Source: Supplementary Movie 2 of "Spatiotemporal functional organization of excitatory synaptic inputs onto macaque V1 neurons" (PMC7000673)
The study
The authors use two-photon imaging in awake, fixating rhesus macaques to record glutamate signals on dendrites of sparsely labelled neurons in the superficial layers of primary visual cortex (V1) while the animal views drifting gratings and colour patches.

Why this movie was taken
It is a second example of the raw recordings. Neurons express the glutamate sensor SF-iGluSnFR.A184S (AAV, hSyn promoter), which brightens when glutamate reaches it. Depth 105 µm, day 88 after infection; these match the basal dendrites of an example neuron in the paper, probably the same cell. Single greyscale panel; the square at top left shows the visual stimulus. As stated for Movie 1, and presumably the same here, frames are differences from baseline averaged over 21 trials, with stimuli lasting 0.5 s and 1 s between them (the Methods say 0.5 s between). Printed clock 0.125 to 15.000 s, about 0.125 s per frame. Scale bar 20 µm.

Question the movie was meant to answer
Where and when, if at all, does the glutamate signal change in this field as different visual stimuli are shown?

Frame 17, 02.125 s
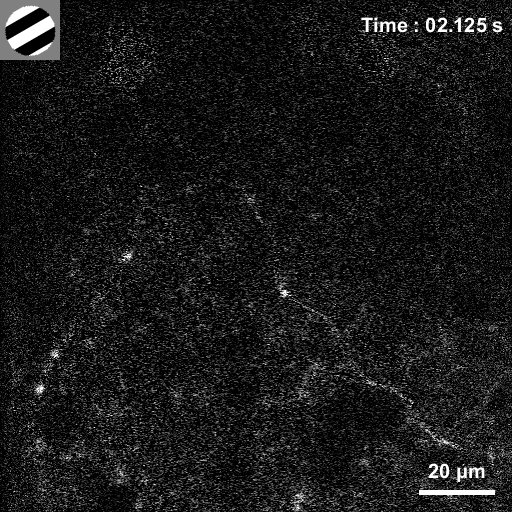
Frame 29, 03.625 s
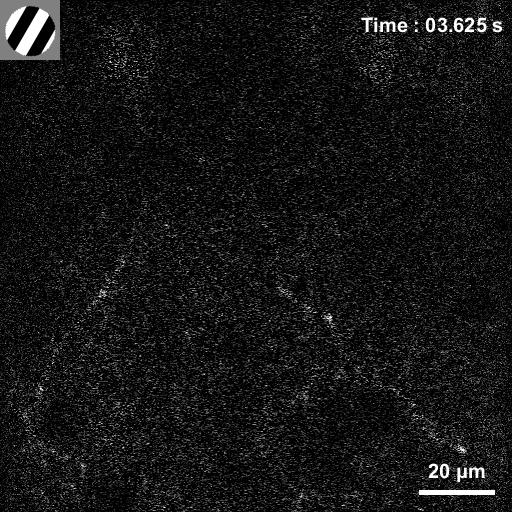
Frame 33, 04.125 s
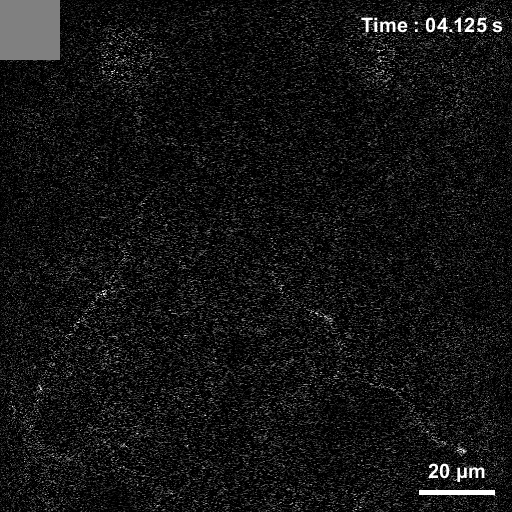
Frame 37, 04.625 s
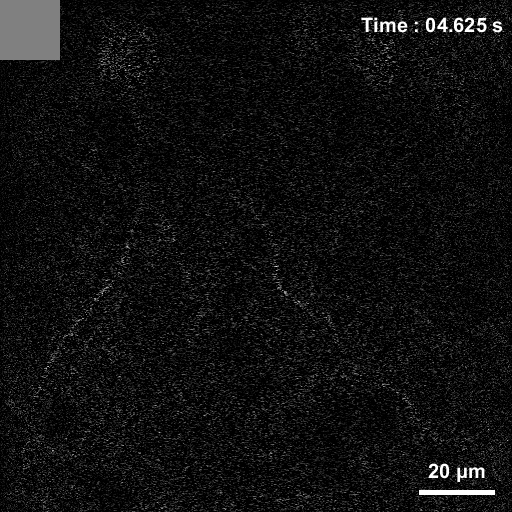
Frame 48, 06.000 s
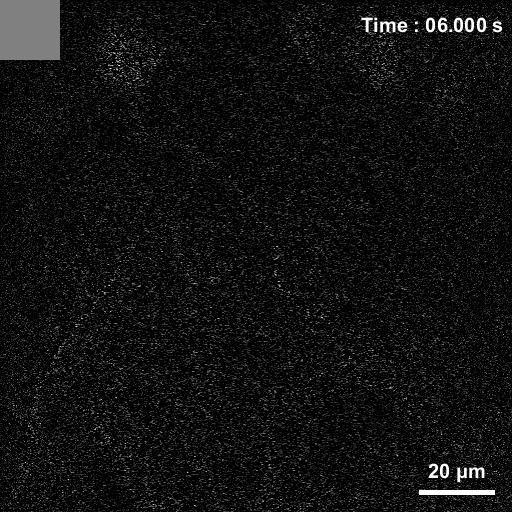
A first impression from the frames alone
Gratings and plain surfaces reuse the same set of sites, apparently as matched pairs on two branches. The notes treat gratings and patches mostly separately. Compared by eye on the contact sheets, the shallow oblique grating (frames 17-21) and the yellow disc (frame 79) share the upper oblique spot, a lower oblique spot and the bend, to within about 2 µm. The steep grating tilted the other way (frame 55) and the black disc (frames 113, 116) appear to share a different pair: the stretch just before the bend and a weak spot on the upper oblique branch. Two sites shared on separate branches are harder to explain by chance overlap than one. Possible causes are axons that respond to both an orientation and a surface colour or polarity, the same axon contacting both branches, or separate axons with related preferences placed together. A few preferred release sites that answer most stimuli is the dull alternative, but these sites are weak or silent for several other stimuli.

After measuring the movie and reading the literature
Grating and plain-disc spots: near, rarely identical
On one monkey neuron, five places where glutamate spots to stripes and to plain discs seemed to coincide were measured precisely: one is the same spot, four are about 1 to 2 micrometres apart (one of them uncertain), and nothing shows that they are matched as pairs on two branches.

The deciding test for a shared axon, single-trial covariance, cannot be run, because the movie is a 21-trial average. The test of cross-branch pairing that could be run came out negative.

V1 neurons receive many excitatory inputs, some driven by edges and some by plain surfaces. The first reader proposed that gratings and discs re-use the same contacts as matched pairs on two basal branches. The named spots are real and last the stimulus.

Of five named places, one truly coincides: the 120° grating and black disc on the oblique branch (-0.01 µm). By fit, four are offset: 30° grating and yellow by 1.23, 2.15 and 1.15 µm, and 120° and black on the winding branch by 2.42 µm. Five same-site controls differ by at most 0.22 µm, and the field moves by no more than 0.26 µm. At the lower oblique place the preference swaps: one site gives 113 to the grating and 18 to yellow, the next gives 20 and 111. The bend is undecided, because peak position gives only 0.53 µm.

Across all 12 strong surface spots, two lie within 0.75 µm of a strong grating spot (1.25 expected) and six lie 0.75-2.5 µm away (3.2 expected, p = 0.08). Against a pure neighbour account, when weak peaks are included 9 of 25 coincide (5.0 expected, p = 0.032), and yellow's upper spot lies on a weak 60° peak. Movie 1 also shows coincidence beyond shuffles (12 vs 2.9, p = 0.0017), which popular sites could produce. Some sites therefore answer both classes.

Matching is another matter. The two chosen combinations beat shuffles nominally (p = 0.029, 0.001) but the best of 24 does not (p = 0.19). Both-branch coincidences exceed chance at 2 µm for weak peaks (8 vs 4.0, p = 0.033) but there are none at 0.75 µm. Resemblance on one branch does not predict it on the other (r = 0.07, p = 0.36; Movie 1 r = -0.04, p = 0.67). The test has limited power.

The source paper covers the ordinary part: a site answering gratings and a colour patch (Fig. 1), a continuous orientation-colour index in 23 neurons (Fig. 3), interdigitated inputs, and many inputs tuned to both. This field's bend is shown with orientation tuning only.

For this one neuron I favour packed, differently tuned inputs with some co-tuned sites (0.65). That offsets mean separate axons is inferred, not shown.

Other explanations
1. Co-tuned site or axon answering both classes. Clear at 1 of 5 named locations (L23.0, 120°/black, -0.01 µm), possible at the bend, and favoured by weak-peak coincidences here (9 of 25, p = 0.032) and by Movie 1. Against: the other offsets. About 0.22 as the main account.

2. One axon on both branches, or matched pairs. Against: similarity on one branch does not predict the other, r = 0.07, p = 0.36 (Movie 2) and r = -0.04, p = 0.67 (Movie 1); 0 both-branch combinations at 0.75 µm. For: 8 vs 4.0 both-branch combinations at 2 µm (p = 0.033). Power is weak: grating-grating similarity agrees across branches only at 0.23 and 0.32. About 0.03.

3. Generic preferred sites or larger dendritic volume. For: on the winding branch all ten profiles correlate positively with a resting-brightness proxy (0.14-0.56). Against: the measured sites are near zero for several stimuli. About 0.08.

4. Motion causing the offsets. Against: at most 1 px shift, controls agree. Below 0.02.

5. Glutamate spread or optical blur producing weak apparent sharing (for example yellow 18 at L47.3). Paper: half-distance below 1 µm, 1/e2 distance 3.6 µm. Contributor, not tested.

6. Choice by eye among 24 combinations. Supported: best of 24 p = 0.19.

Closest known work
PMC7000673 (source, opened) is nearest: same kind of recording, reports inputs tuned to both orientation and colour and inputs of the two kinds interdigitated. Left as new: only micrometre offsets at five places on one neuron, and a negative cross-branch test.

PMC8055908 (passages opened): macaque V1 cell bodies driven by uniform colour can also respond to structured stimuli; somata, not inputs.

PMC12904790 (passages opened): mouse V1 dendritic glutamate sites, diverse grating preferences with 'little spatial organization over micrometer scales'; no surfaces or colours in the passages read.

PMC12063901 (passages opened): several contacts from one axon on one neuron; a model only.

PMC10054929 (abstract only): similarly tuned mouse neurons connect preferentially.

Garg et al. 2019 was met only as a citation in these sources; not opened.

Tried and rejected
- Motion as cause of offsets: rejected. The first registration attempt crashed and was replaced.
- Matched pairs across branches: tested in both movies, not supported, with weak power.
- Two chosen pairs as evidence: nominal p lost when 24 combinations are considered.
- 'Most grating and disc spots are distinct neighbours' as a general claim: withdrawn. It holds for 4 of 5 named places by fit, but weak peaks coincide more than shuffles (9 of 25, p = 0.032).
- Single generic site set: not sufficient.
- Could not be run: half-trial split and trial covariance.
- Caveats: baseline-subtracted, apparently clipped frames, no dF/F; bootstrap over frames, not trials; circular shifts do not preserve dense zones.

